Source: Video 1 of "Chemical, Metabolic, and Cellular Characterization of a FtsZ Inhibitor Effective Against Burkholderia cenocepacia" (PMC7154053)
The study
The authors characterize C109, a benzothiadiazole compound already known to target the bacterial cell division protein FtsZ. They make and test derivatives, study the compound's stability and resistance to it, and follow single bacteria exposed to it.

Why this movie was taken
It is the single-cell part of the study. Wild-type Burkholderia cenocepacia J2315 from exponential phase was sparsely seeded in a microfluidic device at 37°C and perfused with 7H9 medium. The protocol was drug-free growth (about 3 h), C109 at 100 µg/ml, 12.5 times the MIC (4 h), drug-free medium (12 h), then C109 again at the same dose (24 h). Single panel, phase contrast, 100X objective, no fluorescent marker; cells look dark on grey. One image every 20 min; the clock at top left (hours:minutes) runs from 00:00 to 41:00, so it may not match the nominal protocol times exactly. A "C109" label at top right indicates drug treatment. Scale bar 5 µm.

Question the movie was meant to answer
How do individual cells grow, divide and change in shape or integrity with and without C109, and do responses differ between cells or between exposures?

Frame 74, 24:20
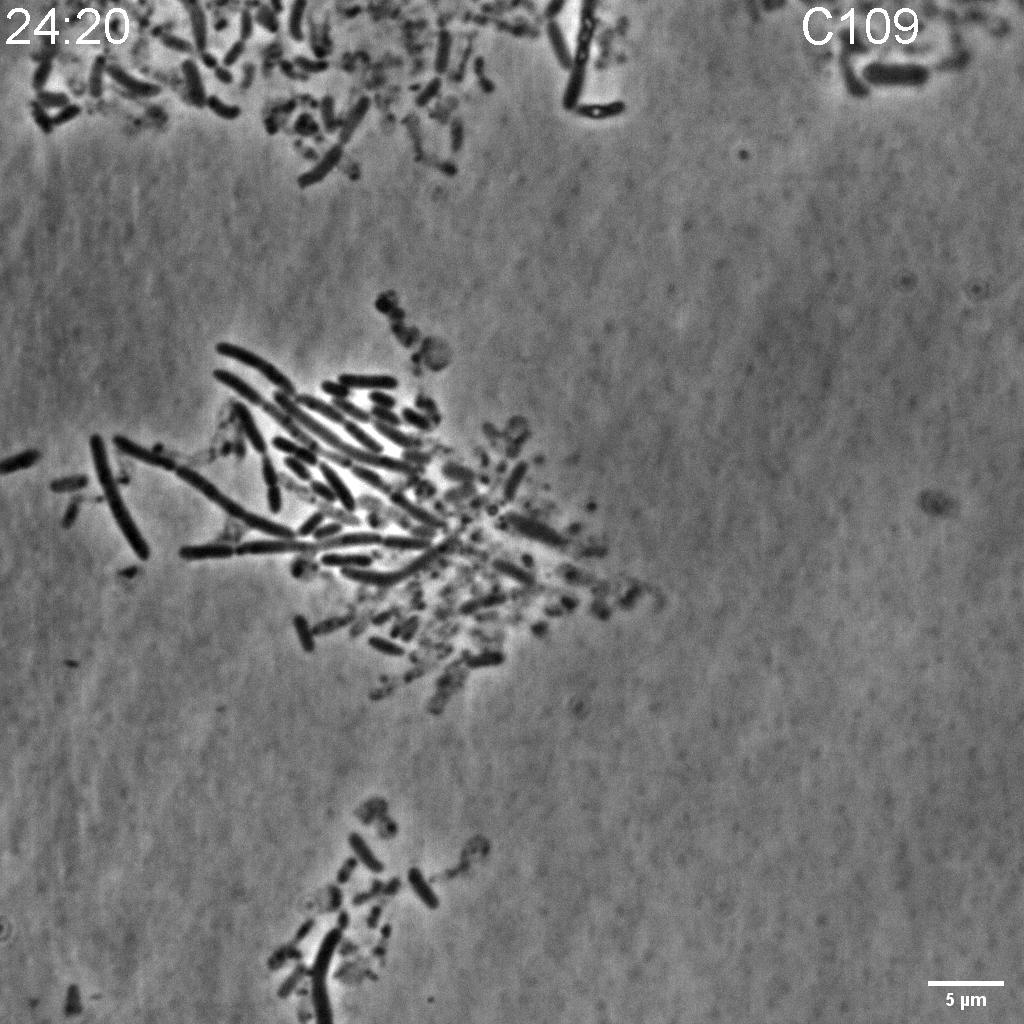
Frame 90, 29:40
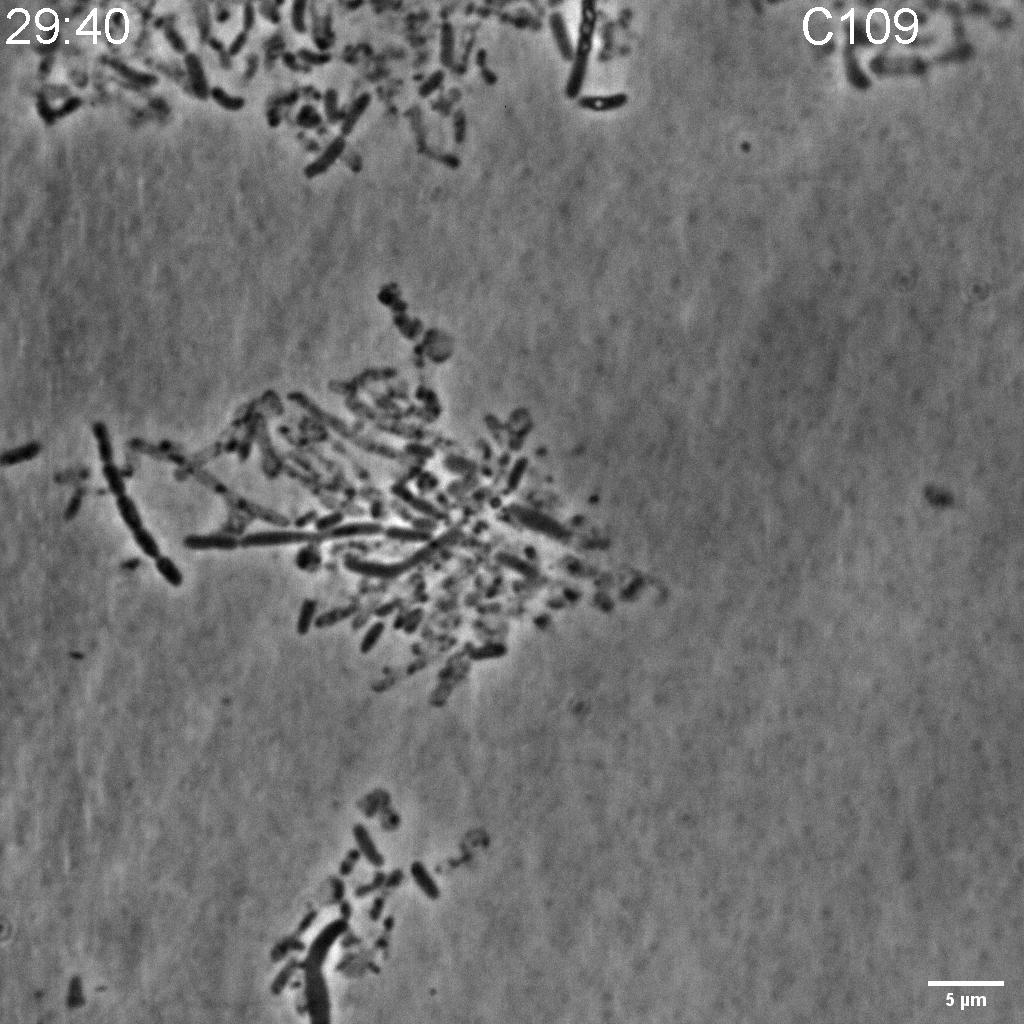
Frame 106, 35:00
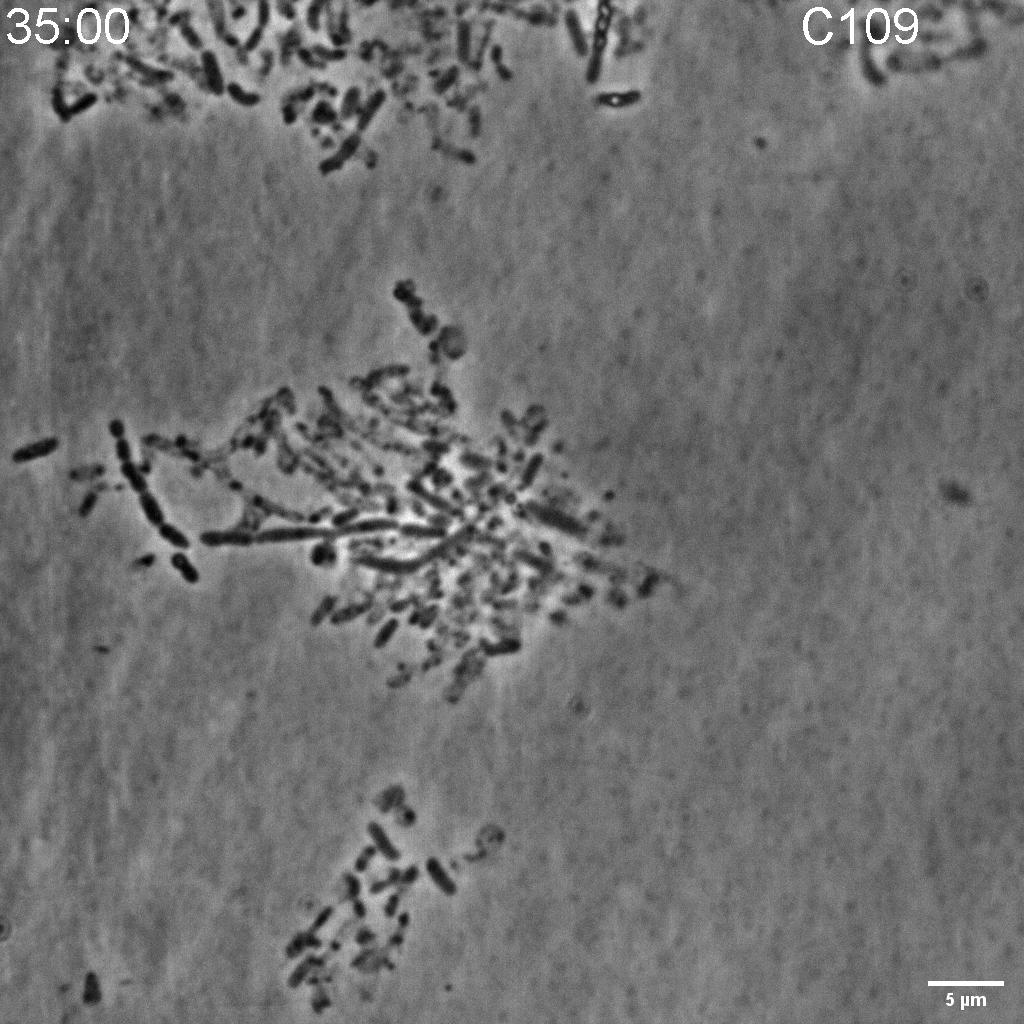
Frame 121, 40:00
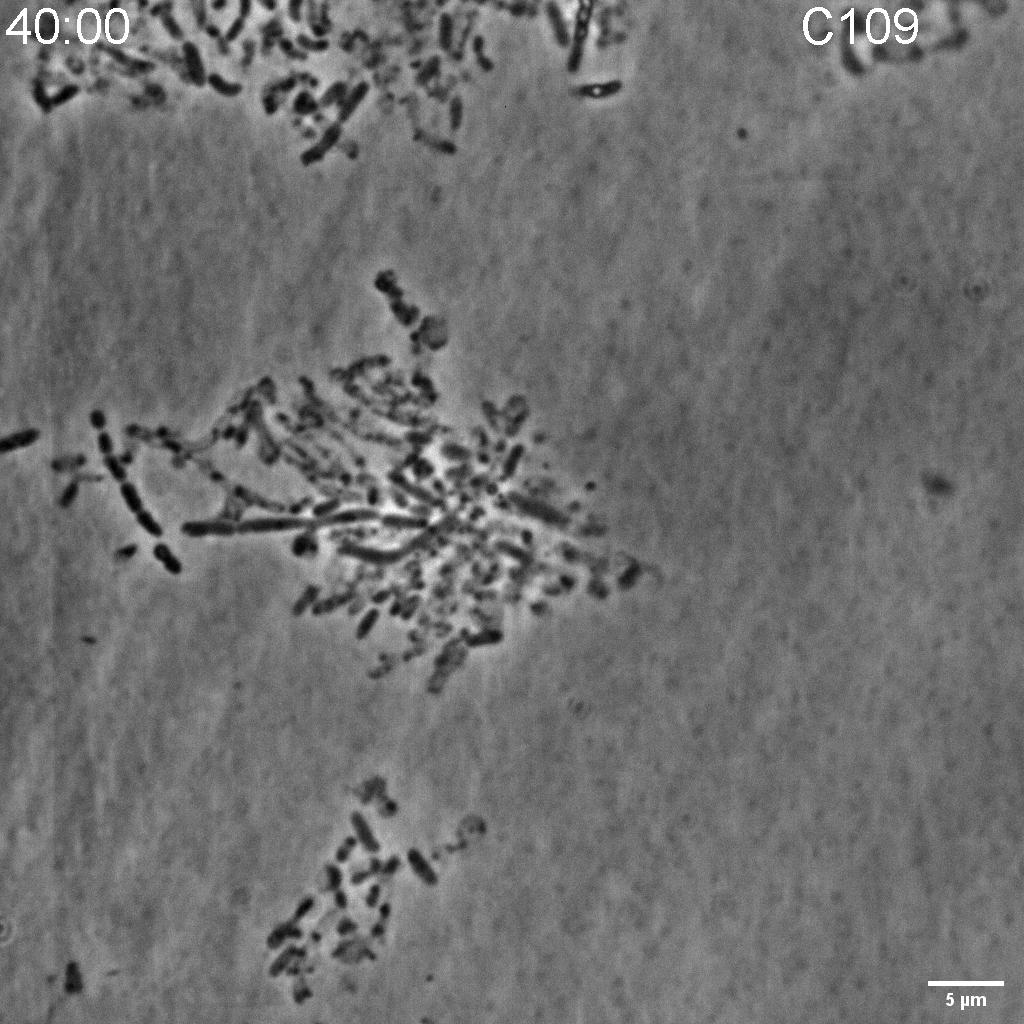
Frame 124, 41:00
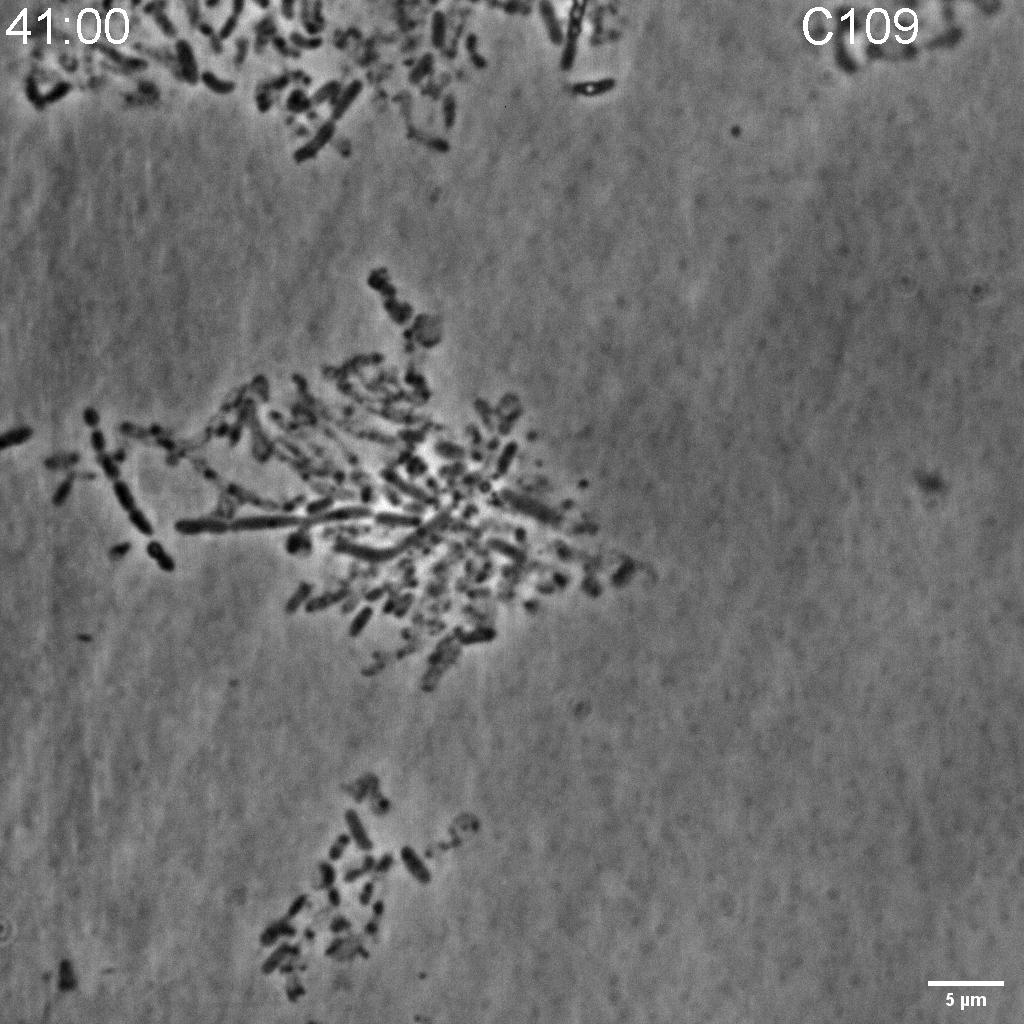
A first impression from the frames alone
A filament makes several spaced constrictions after hours under C109, then freezes as a beaded chain. Seen: the rod grows from about 6.5 to 8.9 µm without a clear septum by frame 74. It reaches about 12 µm with several constrictions by 90 and releases a roughly 2 µm end cell by 92. The remaining constrictions then neither open nor separate for about ten hours. Segment spacing looks close to a normal cell length. Inference: division sites may still be chosen under the drug, and septation may restart late in exposure because the compound loses activity, is expelled or is modified. It then stops with growth. Alternatively the septa formed early and became visible only as cytoplasm shrank.

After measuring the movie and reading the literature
One filament segments late under a division-blocking drug
Of four long bacteria followed under a drug aimed at the cell-division protein FtsZ, one pinched at five spaced sites one after another as its growth ran out, released one end cell, and stayed as a chain of cell-sized beads.

What cannot be tested comes first. This is one phase-contrast movie without a membrane, FtsZ or wall label and without a drug measurement, so when septa closed, and why, is unknown.

C109 blocks FtsZ, the protein that builds the bacterial division ring, so survivors should lengthen without dividing. The reader pointed to an isolated rod that lengthens in the second, long exposure and then becomes a string of beads.

The event is real, in 1 of 4 long cells followed. The drug label is on from frame 61. The rod lengthened from 5.4 to 12.1 µm by frame 90 and stopped, its elongation rate falling steadily from 0.18 per hour to zero. Five constrictions arise in order: 2.9 µm from the top at frame 78, 9.9 and 5.15 µm around frame 86, 7.65 µm at frame 89, and a shallow one at 1.35 µm that deepens until about frame 102. Pieces are 1.4 to 2.5 µm long. At frame 92 the end piece is visibly free; the other four sites never clearly separate.

The chain does not simply freeze then: the top site deepens and the released cell gains a waist without elongation. Sharpening at frames 118-120 coincides with a global contrast change and is not counted.

The neighbours limit the claim. Measured the same way, the diagonal and horizontal filaments each formed one constriction by frame 70 under the label, then nothing comparable; the first lysed at frame 82 and the second persisted to the end. The bottom filament widened and was gone by frame 100. So constriction under C109 occurs in 3 of 4, but late multi-site segmentation in one, and growth arrest alone does not bring it on.

The best reading is slow, incomplete division at spaced sites as growth runs out. The main rival is early septa revealed as the rod narrowed: width and darkness did fall, and a weak early dip lies near the first site. Against it, onsets are staggered and the horizontal neighbour dimmed without beading. Drug loss or efflux is untested; growth fell and did not recover.

The paper says such cells were unable to divide. Yet Figure 7C plots a survivor, not demonstrably this rod, falling from about 9 to under 2 µm2 under C109, and Figure 7B keeps a small division rate. The rod is visible, unmarked, in Figure 5. Sequential pinching of filaments is known in reverting E. coli. What is left is one case under continuous C109, useful for qualifying the paper's wording.

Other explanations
1. Septa formed early and were revealed as the cell narrowed (about 25%). For: width and darkness fall; weak early dip near one site; two neighbours already had one constriction by f70. Against: sites appear over about 11 frames, not together; most have flat profiles before onset; the horizontal neighbour dimmed too (972 at f74 to 750 at f124) without beading. A closed flat septum is invisible in phase contrast, so this stays open.

2. Shrinkage or fragmentation of a dying cell without septal synthesis (about 10%). For: growth is zero from f90 and never resumes. Against: four sites were already pinched by f90, length stayed near 12.1 µm, segments stayed dark. May explain changes after f92.

3. Drug failure, efflux or inactivation (about 5% as main cause). For: C109 efflux and nitroreduction are in the paper. Against: growth falls and does not recover; neighbours in the same flow did not segment. Lysis of neighbours cannot prove active drug, since lysis went on for hours after the first washout. Concentration not measured.

4. Imaging artefact (under 2% for f78-92). Against: stable focus metric, neighbours in the same frames unchanged, separation at f92. Likely for f118-120.

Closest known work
NEAREST: PMC9233674 (opened, passages). UPEC filaments pinch off rods at several sites in sequence, often near the ends. Same: staggered multi-site pinching and end release. Differs: filaments reverting in fresh medium, growing, no FtsZ drug. What is left as new: one filament doing this under continuous C109 while elongation stops.

PMC7154053 (source, opened): same movie; states no division in elongated cells in the second exposure.

PMC6256756 (opened, passages): C109 at 2x MIC for 6 h gives B. cenocepacia filaments without the septated phenotype of ispA/dxs knockdowns; FtsZ-GFP puncta in E. coli. Differs: shorter exposure, no late segmentation.

PMC5061873 (opened, passages): potential sites in FtsZ-depleted E. coli filaments all divide once FtsZ returns. Differs: FtsZ restored, growth resumes.

PMC9839882 (opened, passages): E. coli filaments bud from tips under sub-inhibitory ciprofloxacin or cephalexin. Differs: sub-MIC, growing.

PMC6133276 (opened, passages): reversible CRISPRi filamentation. PMC9687021 (opened, keyword search only): no single-cell result found.

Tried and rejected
Focus or display artefact: rejected for f78-100, accepted for f118-120. One shrinkage event making all sites appear together: not seen. General late segmentation of filaments: rejected by the same strip and profile measurement on two neighbours, which found their single constriction and no comparable later ones (small dips under 0.32 there occur near crossing cells or wander, and the straight sampling path is cruder than for the rod). Identity of the rod with the Fig 7C survivor: not supported. First tracking run failed on seed choice. The 1-D dip test missed the end cell's waist until f124; the width profile and strips show it.

